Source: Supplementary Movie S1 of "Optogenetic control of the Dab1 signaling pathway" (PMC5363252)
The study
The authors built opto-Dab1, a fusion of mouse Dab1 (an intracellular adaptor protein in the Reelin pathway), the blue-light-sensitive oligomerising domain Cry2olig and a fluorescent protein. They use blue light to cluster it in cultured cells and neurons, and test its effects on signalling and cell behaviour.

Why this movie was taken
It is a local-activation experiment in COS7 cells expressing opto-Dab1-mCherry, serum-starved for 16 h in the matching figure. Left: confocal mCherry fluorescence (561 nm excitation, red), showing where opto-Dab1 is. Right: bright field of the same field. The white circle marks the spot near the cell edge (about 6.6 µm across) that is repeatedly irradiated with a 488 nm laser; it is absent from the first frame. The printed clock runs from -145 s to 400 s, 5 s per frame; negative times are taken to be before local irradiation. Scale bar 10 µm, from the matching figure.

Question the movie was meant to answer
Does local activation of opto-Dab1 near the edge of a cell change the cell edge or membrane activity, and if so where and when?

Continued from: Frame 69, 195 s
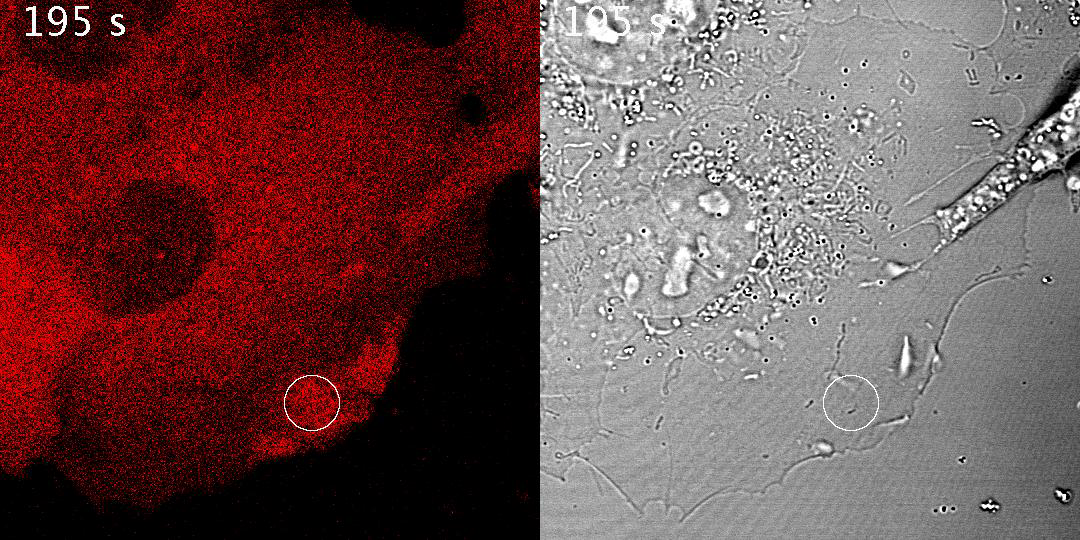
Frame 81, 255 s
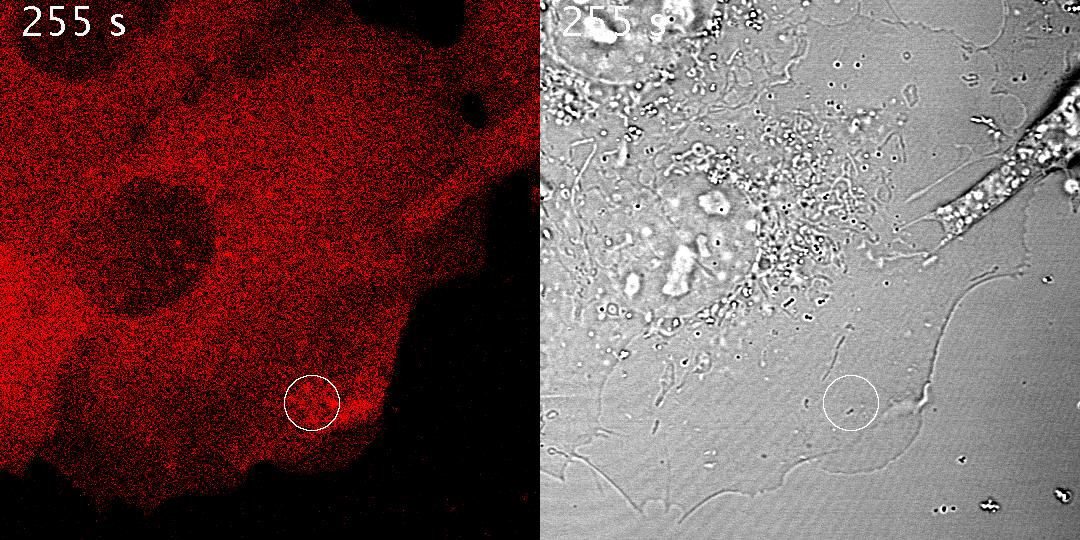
The cell now turns repeated ruffling into its largest advance so far, spreading a broad, thin lamellipodium from the margin beside the irradiated spot. The sheet moves steadily at about 3 µm/min while the paired flank folds flatten by about 225 s, and by 255 s its smooth, convex front lies roughly 3 µm beyond the 195 s margin and 5 µm beyond the resting one. Much of the more distant edge keeps its course, so the drive remains local, probably through Rac-dependent branched actin assembly. This sheet advances at the same pace as the one at 130 s but lasts longer, so the difference is probably not faster actin assembly but better anchorage by new adhesions. A fold that rises at its flank end by 235 s moves rearward, however, so retrograde flow probably still removes unanchored membrane.

Opto-Dab1 is dim in the sheet, as expected where cytoplasm is thin, with no enrichment at its leading edge. The spot stays more than twice as bright as comparable unlit lamella as the folds flatten, strengthening the case for accumulation there. Its texture becomes coarser from about 225–235 s, and the bright patches and dark gaps hold their places between frames, an early sign of Cry2olig clusters that barely move.

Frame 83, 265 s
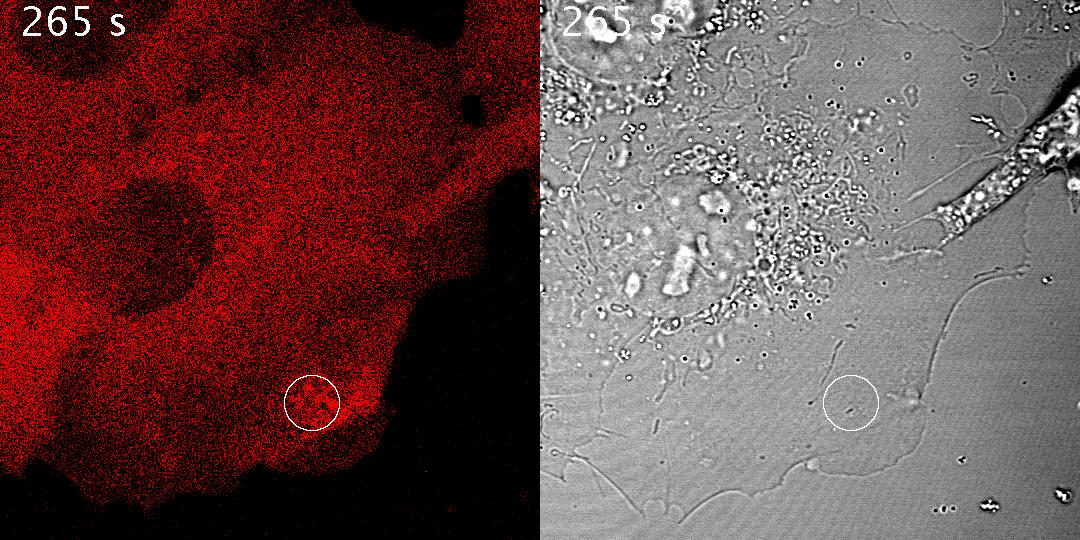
The cell keeps its new lamellipodium advancing beside the irradiated spot rather than folding it back, as it did after 130 s. The convex front gains about another 0.5 µm in these 10 s, the same 3 µm/min as before, so actin assembly still outpaces retrograde flow, perhaps with young adhesions supporting the sheet. Remodelling shifts to its two ends: the tall fold on one flank lowers and spreads into a broader, fainter patch, while a compact fold about 1 µm across gathers at the opposite end by 265 s. These may be the points where advancing membrane meets edge that stays put.

Opto-Dab1 remains dim in the thin sheet and bright along its base. Within the spot, its signal separates into brighter patches with darker gaps, while the surrounding lamella keeps a finer grain. The patches look less distinct at 260 s in single noisy frames, but their arrangement is retained across neighbouring frames, whereas the surrounding grain changes each time. Even thickening should not give lasting patchiness confined to the lit area, so this strengthens the case for slow-moving Cry2olig clusters.

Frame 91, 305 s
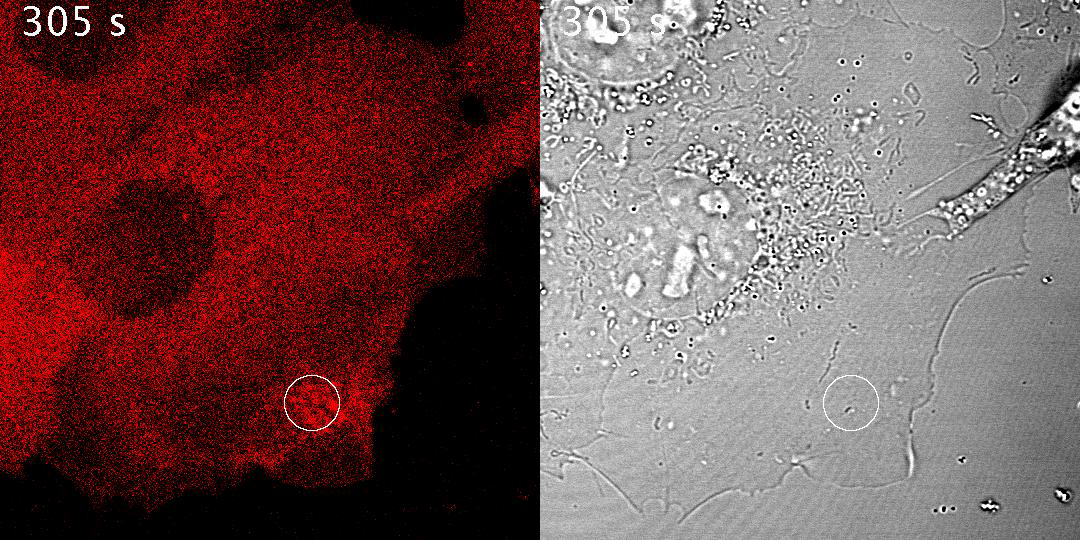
The cell drives its lamellipodium forward at the front while losing it along one side. The front advances another 1.5–2 µm by 305 s, with no sign of slowing. The side nearest the tall fold first lifts into a straight upright fold at 275 s, about 6 µm long, which drops again within 5 s; the rounded sheet is angular by about 285 s, and the side then draws in by 1–2 µm. From about 285–290 s a narrower fold starts at the sharp outer corner and grows to about 6 µm by 305 s. Probably the front still has actin assembly and some adhesion, while tension and retrograde flow gather poorly anchored membrane along the side. Just beyond that side, the margin begins to bulge outward from about 290 s. The small fold at the opposite end spreads and then thins into short strands.

Opto-Dab1 remains bright and coarse-grained within the spot, although the flank folds beside it have flattened. The patches blink in single frames, but their pattern persists through the interval while the surrounding grain does not, so local accumulation as nearly immobile Cry2olig clusters is now the better reading. Outside the spot, opto-Dab1 still follows thickness, staying dim in the thin sheet.

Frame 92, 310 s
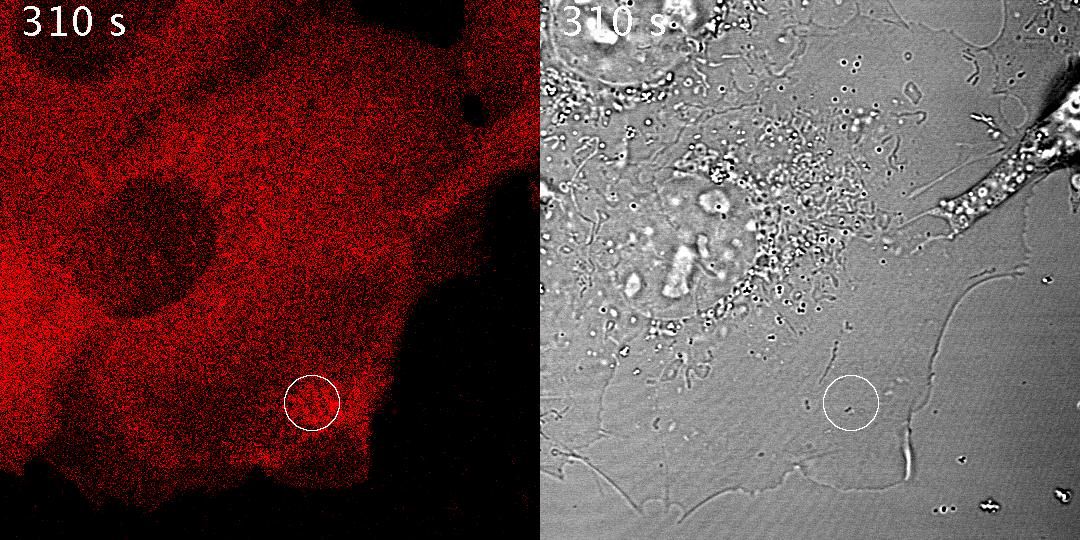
The cell continues the same uneven remodelling beside the irradiated spot, with little net movement in 5 s. The upright fold on the retracting side becomes thicker and slightly longer, now about 7 µm, while its outer corner shifts inward by less than 0.5 µm. This fits tension and retrograde flow still gathering membrane there. The sheet's front moves only a fraction of a micrometre, as expected if it simply keeps its earlier slow advance, so actin assembly and some adhesion probably still support it. At the opposite end, the small fold thins further towards a plain edge line, leaving the upright fold as the main site of folding.

Opto-Dab1 remains about twice as bright within the spot as in comparable unlit lamella. Its patches look less separate than at 305 s, but they lie in the same places as in the frames around, so noise or a slight focus change probably blurs them. The thread just inward of the spot, probably a mitochondrion, looks straighter and more continuous. Focus could contribute to that too, but nearby organelles show no obvious damage from the repeated light.

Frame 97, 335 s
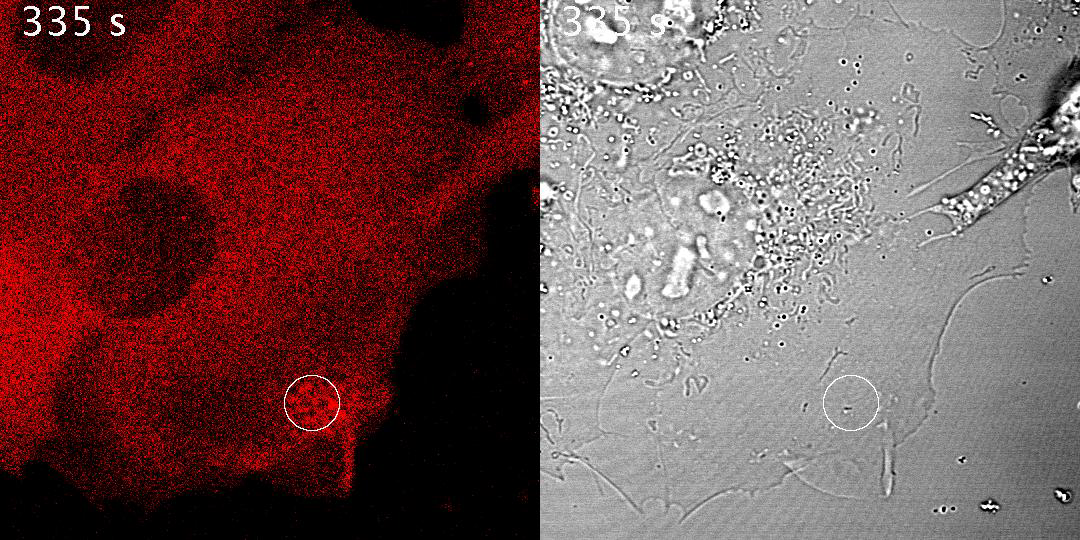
The cell redistributes its protrusion beside the irradiated spot: the sheet's side keeps collapsing while neighbouring margin advances. The upright fold moves inward by about 2 µm and lengthens to roughly 8 µm by 335 s, narrowing the sheet, although its front still advances by about 1 µm. This strengthens the view that tension and retrograde flow gather poorly anchored membrane at the side while actin assembly continues at the front. Just beyond the fold, the margin closest to the spot bulges outward by about 2 µm, clearest from 330 s, as if the local drive, probably Rac-dependent, were building a second protrusion there while the first is dismantled. At the sheet's opposite end, a fold is up by 325 s, peaks near 330 s and flattens by 335 s.

Opto-Dab1 forms a bright line along the fold, as stacked membrane and cytoplasm would. Within the spot, patches with dark gaps are clear from 320 to 335 s while the surrounding lamella stays finer-grained. Their arrangement matches the one seen a minute earlier, so Cry2olig clusters here seem to be held nearly in place, perhaps on the membrane, rather than drifting in the cytoplasm.

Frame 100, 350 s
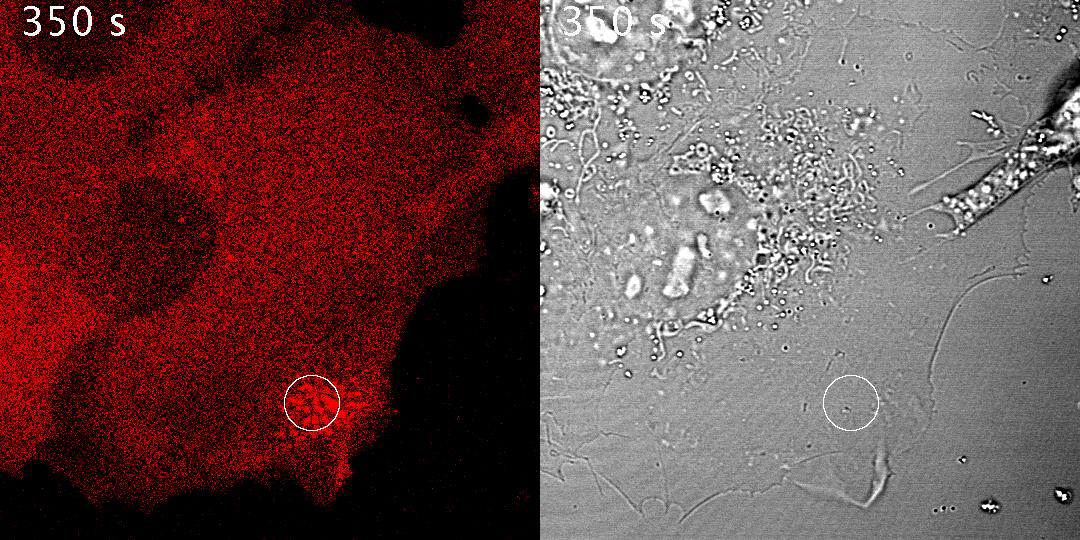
The cell now gives the clearest evidence yet that light assembles opto-Dab1. From 345 s, discrete bright patches and short streaks fill the irradiated spot, and by 350 s similar puncta lie just outside it, mostly toward the nearby margin. The shift in organelle contrast indicates a new focal plane, and the patches largely keep the arrangement they had before, so better focus has probably sharpened clusters already present more than new ones have formed. That would also suggest they lie near one membrane surface, probably the ventral one. Uniform thickening would not produce separate puncta, so Cry2olig clustering is now well supported. Those outside could be oligomers that diffused out, or products of scattered light.

The lamellipodium keeps losing its side. Its outer corner moves inward by about 2–3 µm while its tip creeps outward by about 1 µm, and the upright fold bends and broadens. Retrograde flow and tension probably still gather weakly anchored membrane there. The bulge closest to the spot persists and still edges outward, with a faint patch of folding behind its edge, so membrane activity and clusters remain concentrated in the same region.

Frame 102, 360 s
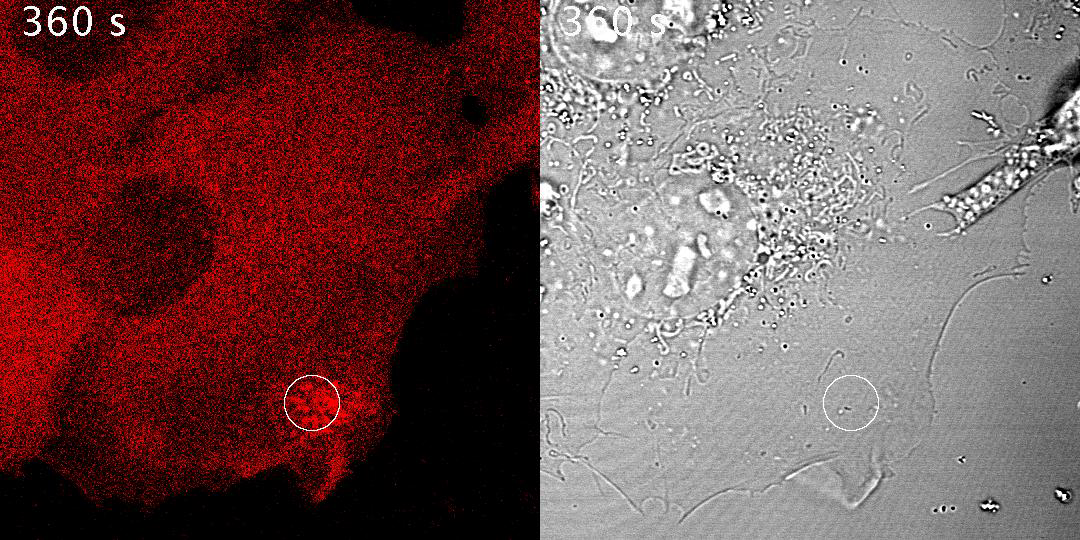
The cell is now dismantling its lamellipodium from both sides. The outer corner of the upright fold swings inward by about 1.5–2 µm over 10 s and the fold tilts, while at the opposite end a faint line along the sheet's base thickens by 360 s into a fold about 6 µm long. Between them the thin sheet has lost most of its dim opto-Dab1 signal, leaving mainly a narrow wedge along the upright fold. Its front no longer creeps outward, so retrograde flow and tension probably now outweigh actin assembly, with little adhesion left to hold the membrane. The bulge nearest the spot keeps its place, so this is not a general retraction.

Opto-Dab1 stays in distinct patches with dark gaps inside the spot, even as organelle contrast shows another focus shift, which further supports Cry2olig clustering. The puncta outside the spot are less distinct at 360 s; focus could hide them, so dispersal cannot be inferred.

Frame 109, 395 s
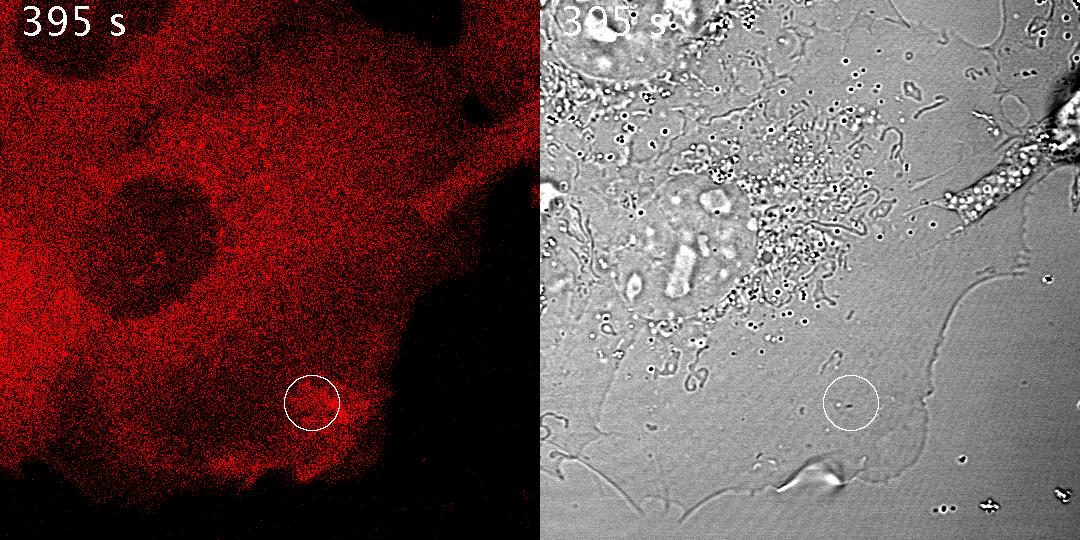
The cell finishes collapsing its lamellipodium but enlarges a protrusion beside the irradiated spot. The sheet's two folded sides close toward each other while its front draws in by about 4 µm. By 385 s little thin membrane is left between them, and by 395 s a single arched fold about 8–9 µm long sits roughly 2 µm outside the original margin. Without enough adhesion, tension and retrograde flow have probably gathered the sheet back into the cell. Meanwhile the bulge nearest the spot advances by another 1–1.5 µm and fills out toward the collapsing fold, forming a smooth rounded lobe by 385–395 s. Local drive, probably Rac-dependent, therefore seems to persist as one protrusion replaces another, and the cell gives back only a small part of the area it has gained.

Opto-Dab1 keeps its distinct patches within the spot through 375 s, with bright signal extending into the lobe, which strengthens the case for Cry2olig clustering. The patches blur by 395 s while overall brightness in the spot remains. Organelle contrast shows focus moving over the same period, so this is not evidence that the clusters disassemble.

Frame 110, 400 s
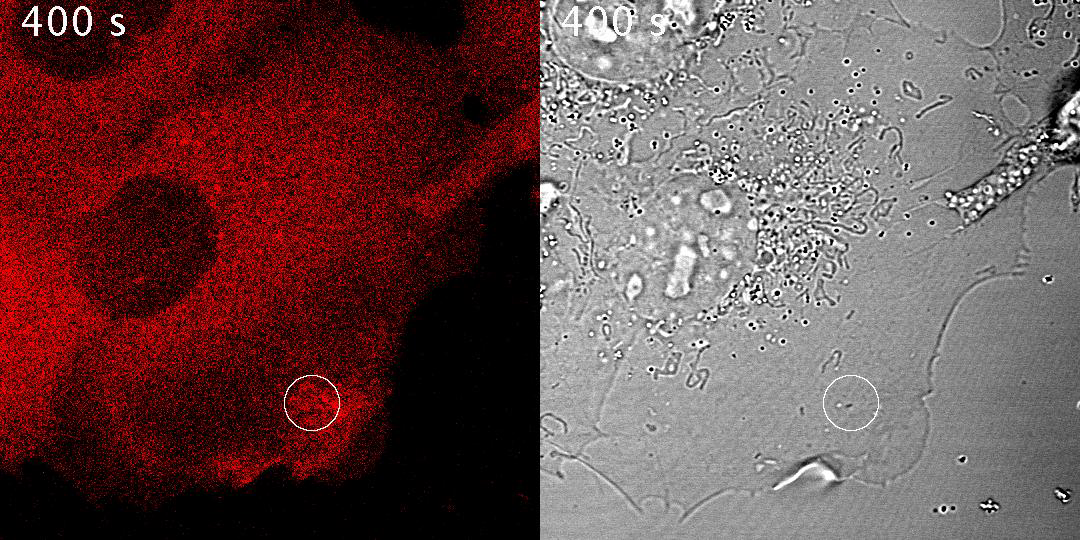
The cell ends the movie still ruffling beside the irradiated spot. In these last 5 s the arched fold becomes slightly sharper and shifts inward by roughly 0.5 µm, as expected if retrograde flow and tension are still gathering the collapsed sheet. The rounded lobe nearest the spot keeps its outline, so some actin assembly or adhesion probably still supports it, while distant margin stays quiet.

Opto-Dab1 again shows patches with dark gaps inside the spot. They return as organelles sharpen, which fits focus, not disassembly, having blurred them at 395 s.

Overall, an edge that was quiet for about 140 s began cycles of ruffling, spreading and collapse near the spot from about 60–70 s, after opto-Dab1 had started to accumulate there but before clusters could be resolved. The cycles leave a real advance: the lobe stands roughly 5–7 µm beyond the resting margin, and the cell covers about 100 µm² more ground here than at the start. This supports a local opto-Dab1 effect on protrusion. In this movie alone, one cell without a control cannot exclude a direct response to the laser, and Src-family kinase and Rac activity were not visualised.

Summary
Opto-Dab1 lets blue light replace Reelin: Cry2olig clusters Dab1, which probably recruits Src-family kinases, adaptors and Rac to drive actin assembly. In neurons, receptor clustering by Reelin is what triggers Dab1 phosphorylation by Src-family kinases and recruitment of Crk and PI3K [PMC7916142]. From −145 s to −5 s, opto-Dab1 stayed diffuse in the COS7 cell and the lamellar edge was quiet. After irradiation began, opto-Dab1 rose in the spot within about 20–35 s, to 1.6 times comparable unlit lamella by 80 s and 2.5 times by 185 s; a transient ruffle appeared about 15 µm away (roughly 20–75 s). From about 60–70 s the margin beside the spot advanced and ruffled. A first sheet reached about 4.5 µm and folded back at 145 s. From about 180 s a larger lamellipodium advanced steadily at about 3 µm/min to around 335–350 s, while its side drew in from about 285 s; it collapsed by 395 s. Meanwhile the neighbouring margin formed a lobe that still stands roughly 5–7 µm beyond the resting edge at 400 s. The cell gained about 100 µm² here, while distant margin mostly kept its course. The spot's signal became coarse and patchy from about 225–235 s, in a pattern that held its place, and sharpest at 345–360 s.

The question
Yes for this cell, with strong local evidence. Local irradiation was followed by repeated protrusion, ruffling and partial collapse within several micrometres of the spot, beginning about a minute after it started and leaving a net advance. Compare the quiet edge at −145 s with the first nearby sheet and fold at 85 s, flank ruffles at 190 s, the lamellipodium at 255–310 s, and the arched fold and lobe at 400 s. Opto-Dab1 accumulation is already measurable at 50 s, and patches are visible in the spot at 310, 350 and 400 s. This movie alone cannot show that opto-Dab1 caused the response, and it has no Src, Rac or Dab1 phosphorylation readout. The paper's Supplementary Movie S3 supplies a useful control: in a COS7 cell with opto-Dab1-5F, whose name indicates five tyrosines changed to phenylalanine, the same kind of local irradiation makes the protein accumulate and turn patchy at least as strongly, yet the nearby margin stays put and the local cell area changes by only about 1%. Laser light or clustering alone therefore seems insufficient, and the response probably needs Dab1 tyrosine phosphorylation. This rests on one cell of each kind.

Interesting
First, accumulation (20–35 s) preceded nearby protrusion (60–70 s), and both preceded a resolvable cluster pattern (about 225 s). Small oligomers may be enough to signal. The order is fairly certain, the cause is not. Later patches kept nearly the same positions for two minutes or more, so the clusters may be tethered to membrane. Test with TIRF imaging, photobleaching recovery, and a phospho-Dab1 or Rac biosensor.

Second, both main sheets advanced at about 3 µm/min, but one folded back after about 4.5 µm while the other grew for more than two minutes. Anchorage, rather than the speed of edge advance, may decide which protrusions last. The speeds and cycles are clear, the mechanism is a guess. Test by imaging paxillin and actin, varying fibronectin density, and inhibiting Arp2/3.

Third, the slender neighbour, which also expresses opto-Dab1 but lay outside the spot, lost its longest process over this cell's lamella: the tip folded at about 190–210 s, and the process shortened to a stub by about 350 s. Its shorter processes were still visible late in the movie. This could be spontaneous retraction, contact signalling or scattered light; its body had already narrowed before irradiation. I am fairly sure of the retraction, because the shorter processes stay visible in the same focus. Test with membrane-labelled z-stacks and unlit neighbours.

